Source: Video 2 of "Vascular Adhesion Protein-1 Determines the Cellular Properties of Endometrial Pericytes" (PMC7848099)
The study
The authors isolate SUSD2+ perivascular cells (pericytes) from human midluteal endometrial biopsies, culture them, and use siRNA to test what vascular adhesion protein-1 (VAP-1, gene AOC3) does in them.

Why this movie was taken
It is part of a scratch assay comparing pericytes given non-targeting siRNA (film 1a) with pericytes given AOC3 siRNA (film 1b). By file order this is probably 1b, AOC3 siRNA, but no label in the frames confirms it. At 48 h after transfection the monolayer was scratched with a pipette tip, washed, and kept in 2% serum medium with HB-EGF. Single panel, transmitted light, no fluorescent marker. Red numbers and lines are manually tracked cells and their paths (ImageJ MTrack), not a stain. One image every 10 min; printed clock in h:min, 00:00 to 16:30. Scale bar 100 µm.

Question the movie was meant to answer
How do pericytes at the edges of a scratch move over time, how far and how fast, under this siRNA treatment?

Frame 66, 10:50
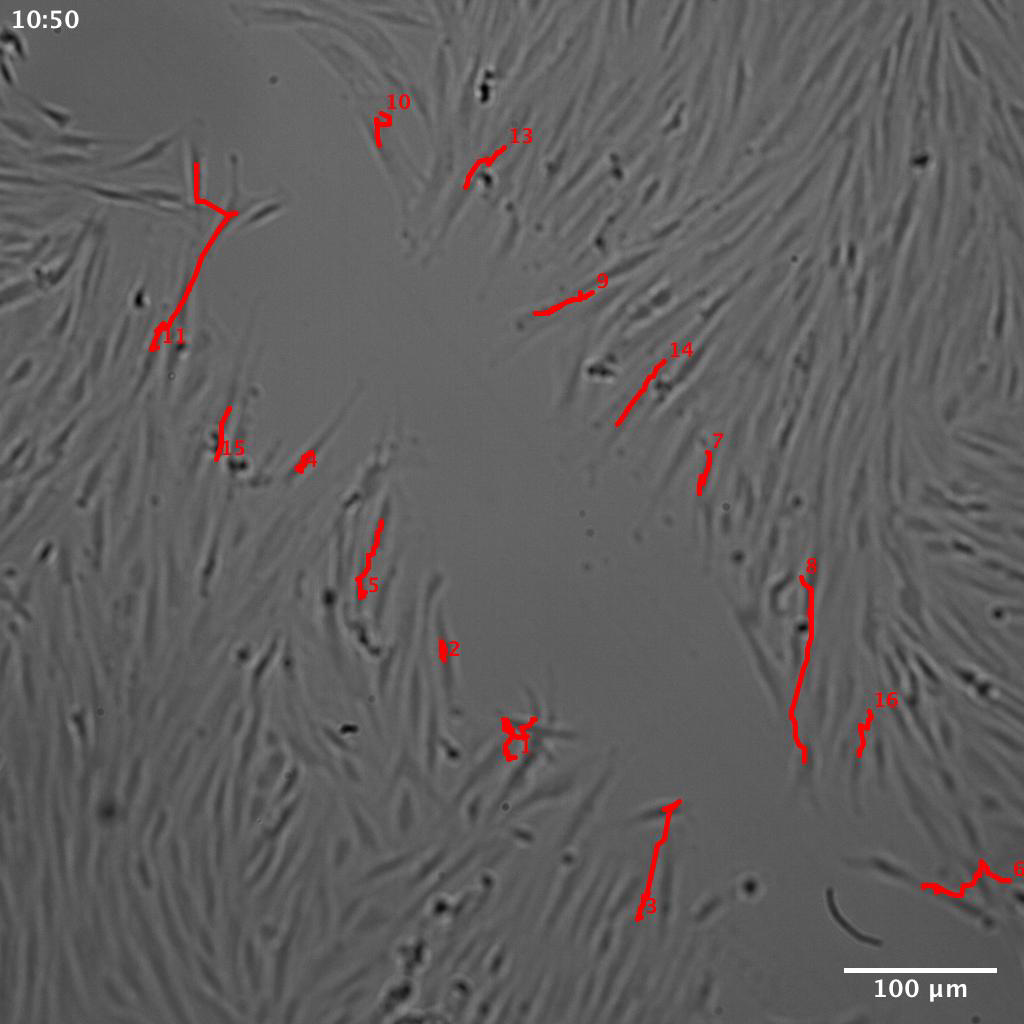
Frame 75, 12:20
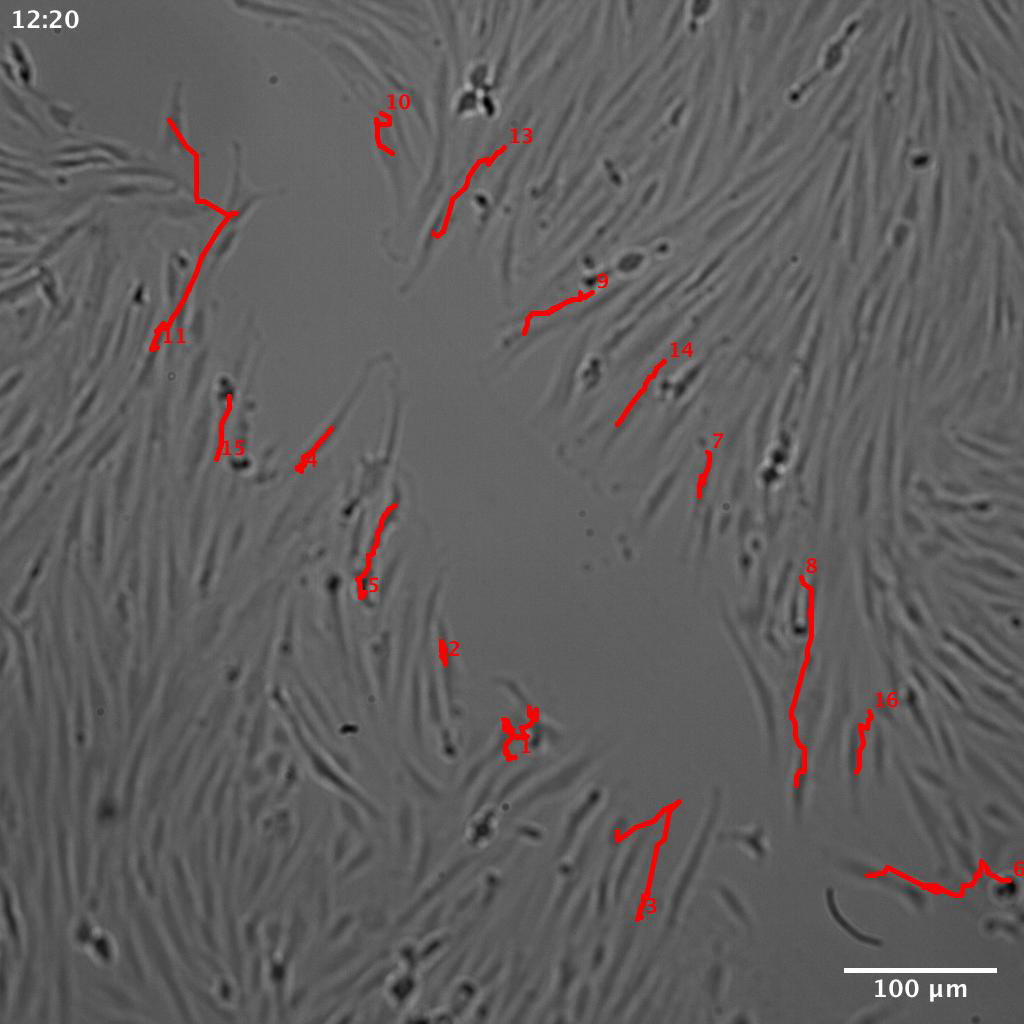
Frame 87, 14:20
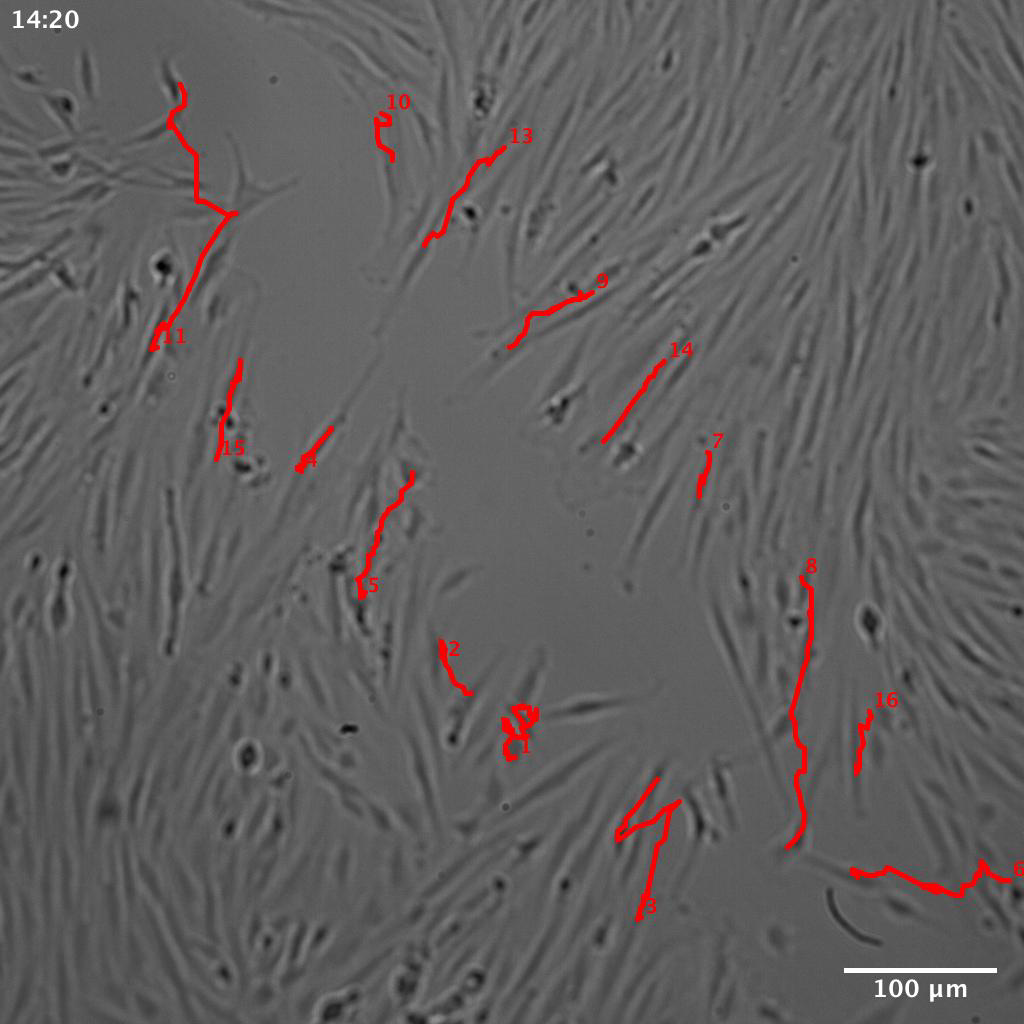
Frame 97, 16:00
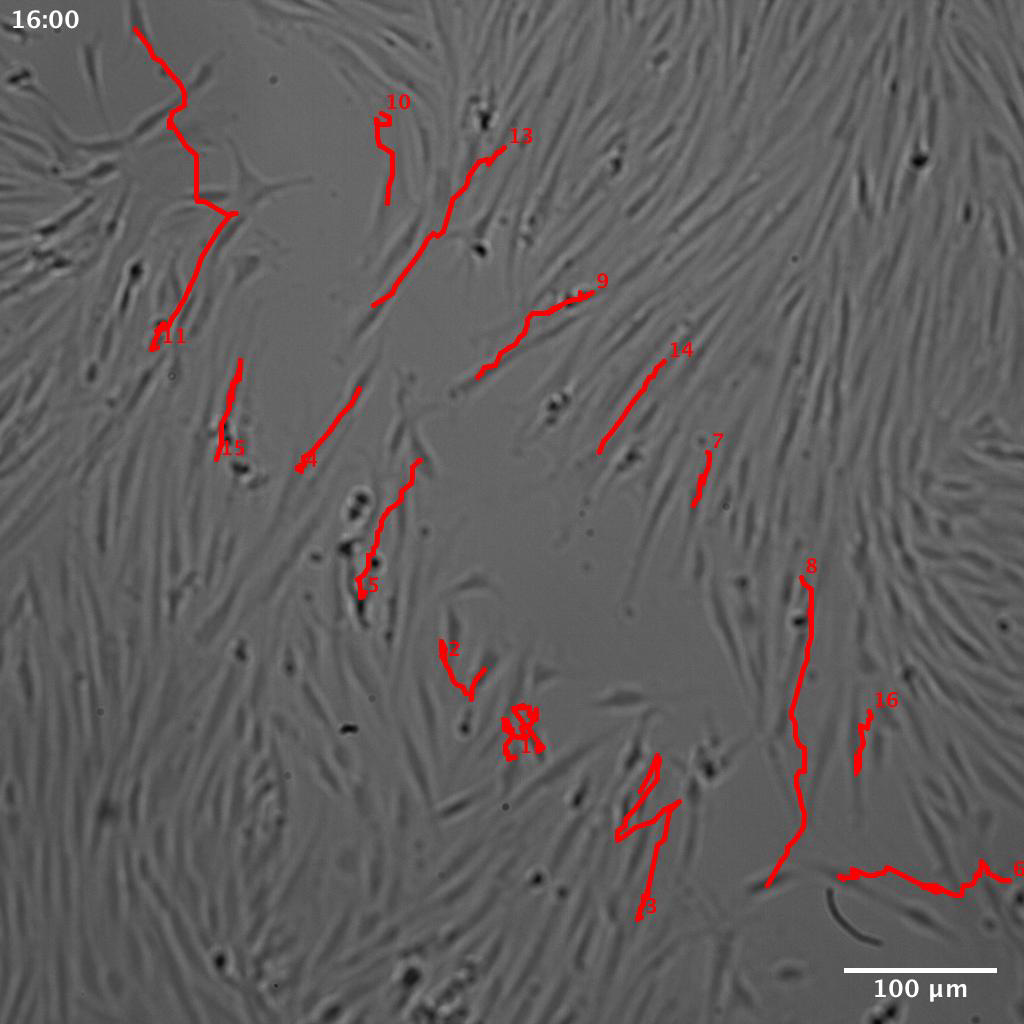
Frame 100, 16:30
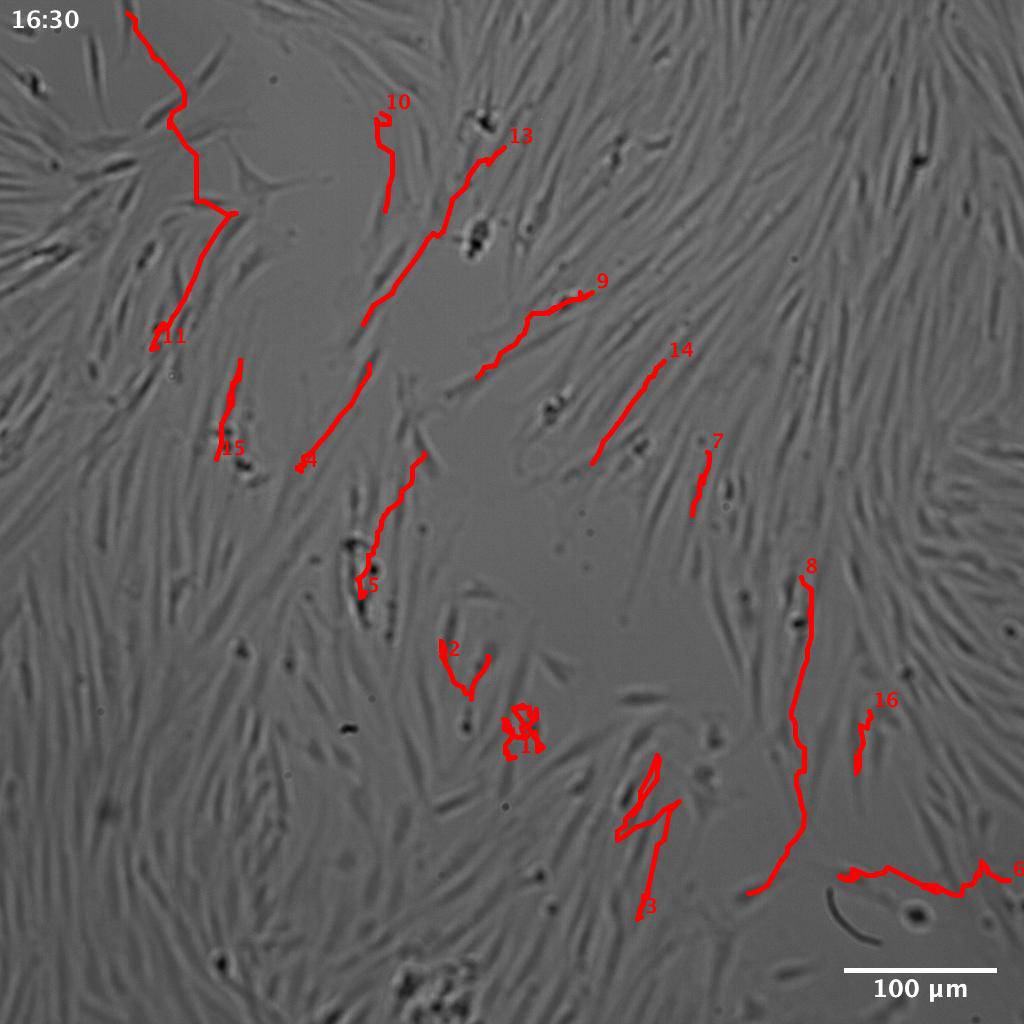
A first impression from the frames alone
Two pericytes from opposite sheets speed up toward each other after their process tips nearly meet. Seen: the processes of 13 and 4 form an almost continuous strand from about 13:50. The body of 13 then makes its fastest run (about 50 µm, mostly 14:40-15:30) along that line, while 4 closes in from the other side until the track ends are about 25 µm apart. Established: many mesenchymal cells pause or repolarise away after collision (contact inhibition of locomotion), and pericytes elsewhere have been reported to be linked by fine tubes. Inference: endometrial pericytes may find each other with long processes and haul along a shared strand or matrix track, which could help rebuild continuous vessel cover. Shared prior alignment could give the same picture from one pair.

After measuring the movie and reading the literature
Two meeting pericytes speed up side by side
In one pair of cells from opposite sides of a scratch, the tips nearly meet and both cells then speed up into side-by-side lanes, but unlinked cells show similar bursts and none of three other meetings shows such a speed-up toward the partner, so hauling on a shared strand is not supported.

When a pericyte monolayer is scratched, cells from the two edges send long processes into the gap and some meet head to head. The first reader saw cells 13 and 4 speed toward each other after their tips nearly met, and proposed that they haul along a shared strand.

First, what cannot be tested: contact, adhesion and pulling are not visible in transmitted light, and this is one pair.

The meeting is real. Processes extend from about frame 70 and form a nearly continuous line at frames 83-88. The speed-up is real too. The printed marker lags and then jumps, so I followed the front of the dark body: cell 13 goes from 9-12 to 33-35 µm/h, and cell 4 from about zero to about 20 µm/h, around frame 87. Drift and repeated frames do not explain this.

Hauling fits poorly. The line is lost at frames 89-90, when cell 13's tip withdraws or bends aside; the bodies then run into adjacent lanes and stay fast for over an hour. Both cells moved at 20-28 µm/h before any meeting. The preceding stop is not a response to contact either: cell 4 had stopped by frames 74-79.

Controls cut both ways. For coupling, pair 13-4 has the strongest joint step-up of 55 pairs, and cell 13's burst is matched in only 5% of other cells' hours. Against it, distant cells 13 and 6 score nearly as high at frame 66, the other film's best pairs reach 34-35 µm against 40, and nearby cells 9 and 10 step up at frame 88 without being part of this pair.

Three other meetings show no such speed-up toward the partner. Cell 8 slows late in its link to cell 6 and speeds up, moving away, as the link is lost, although its first joined hour was fast. Cell 9 slows as a thin process reaches it. In the other film, cell 7 backs off and cell 2 turns. So 1 of 4 meetings, picked by eye, shows approach with acceleration.

The best account is ordinary stop-and-go migration of two pre-aligned cells, ending side by side. A contact-triggered side-step remains possible; the film ends before the bodies pass.

The source paper reports only mean distance and speed. Reversal, sticking and walking past are established outcomes of head-on collisions. Nanotubes link retinal pericytes, but nothing here identifies one.

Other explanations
1. Hauling along a shared strand or tether. For: joint restart after tips meet, top of 55 pairs. Against: line lost at frames 89-90 with speed still high; lateral lanes; 3 of 3 other meetings disagree. Cells 8 and 6, joined from about frame 82-84 to 96: cell 8 moved 32 µm in its hour at frames 82-87, slowed while still joined (steps of 5, 4, 8 µm at frames 89, 91, 93), then 39 µm in 95-100 as the link was lost, moving away. Its early joined frames 82-87 were fast, which weakens 'joined means slow'. About 5%.

2. Contact changes behaviour without hauling (side-step and restart, walk-past-like). For: cell 13's tip bends aside just after meeting; joint restart. Against: the slow-down predates the meeting; passing is not completed; one pair. About 14%.

3. Marker artefact. The 26 µm jump is partly lag, but the body front accelerates. About 2%.

4. Contact inhibition with reversal. Fits cells 7 and 2 in the other film, and perhaps cell 9, whose front slows as a thin process reaches it (64 to 37 µm from lane end in frames 88-94, then about 34-37). Cells 13 and 4 keep going. About 1%.

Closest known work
Nearest opened: PMC3773336. Head-to-head collisions of neural crest cells end in repolarisation, sticking or walking past. Same: head-on meeting, onward travel as one known class. Differs: endometrial pericytes on an open scratch, passing not completed. What is left as new: only the cell type and one example of joint speed-up.

PMC5161303 (opened): model with reversal, sticking, walk-past, chaining; walk-past needs the cells to polarise to opposite sides, like cell 13's side-step; it quotes 1.6% walk-past for neural crest.
PMC4761371 (opened): review; fibroblasts slow with contacts; head-to-head differs from head-to-side.
PMC8851476 (opened): retinal interpericyte nanotubes linking capillaries; not migration.
PMC6173884, PMC9256725 (abstracts only): pericyte nanotubes in brain vessels and co-culture.
Searches for speed-up after contact, nanofibre collisions and endometrial pericyte encounters gave no match.

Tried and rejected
My first draft said contact caused a pause; withdrawn, because cell 4 stopped by frames 74-79 and cell 13 slowed from 79, before the tips met. 'Walk-past' narrowed to side-by-side lanes because passing is not filmed. Body-front tracking of cells 9, 14 and 8 was unstable, so only cell 9's front is quoted, where it agrees with pictures. A first overlay step measure was contaminated by compression noise and replaced by connected new pixels. Tracks mostly update every second frame, and pair scores share cells, so the rank of 55 is descriptive, not a p-value. Cells in crowded sheets and untracked cells were not scored.

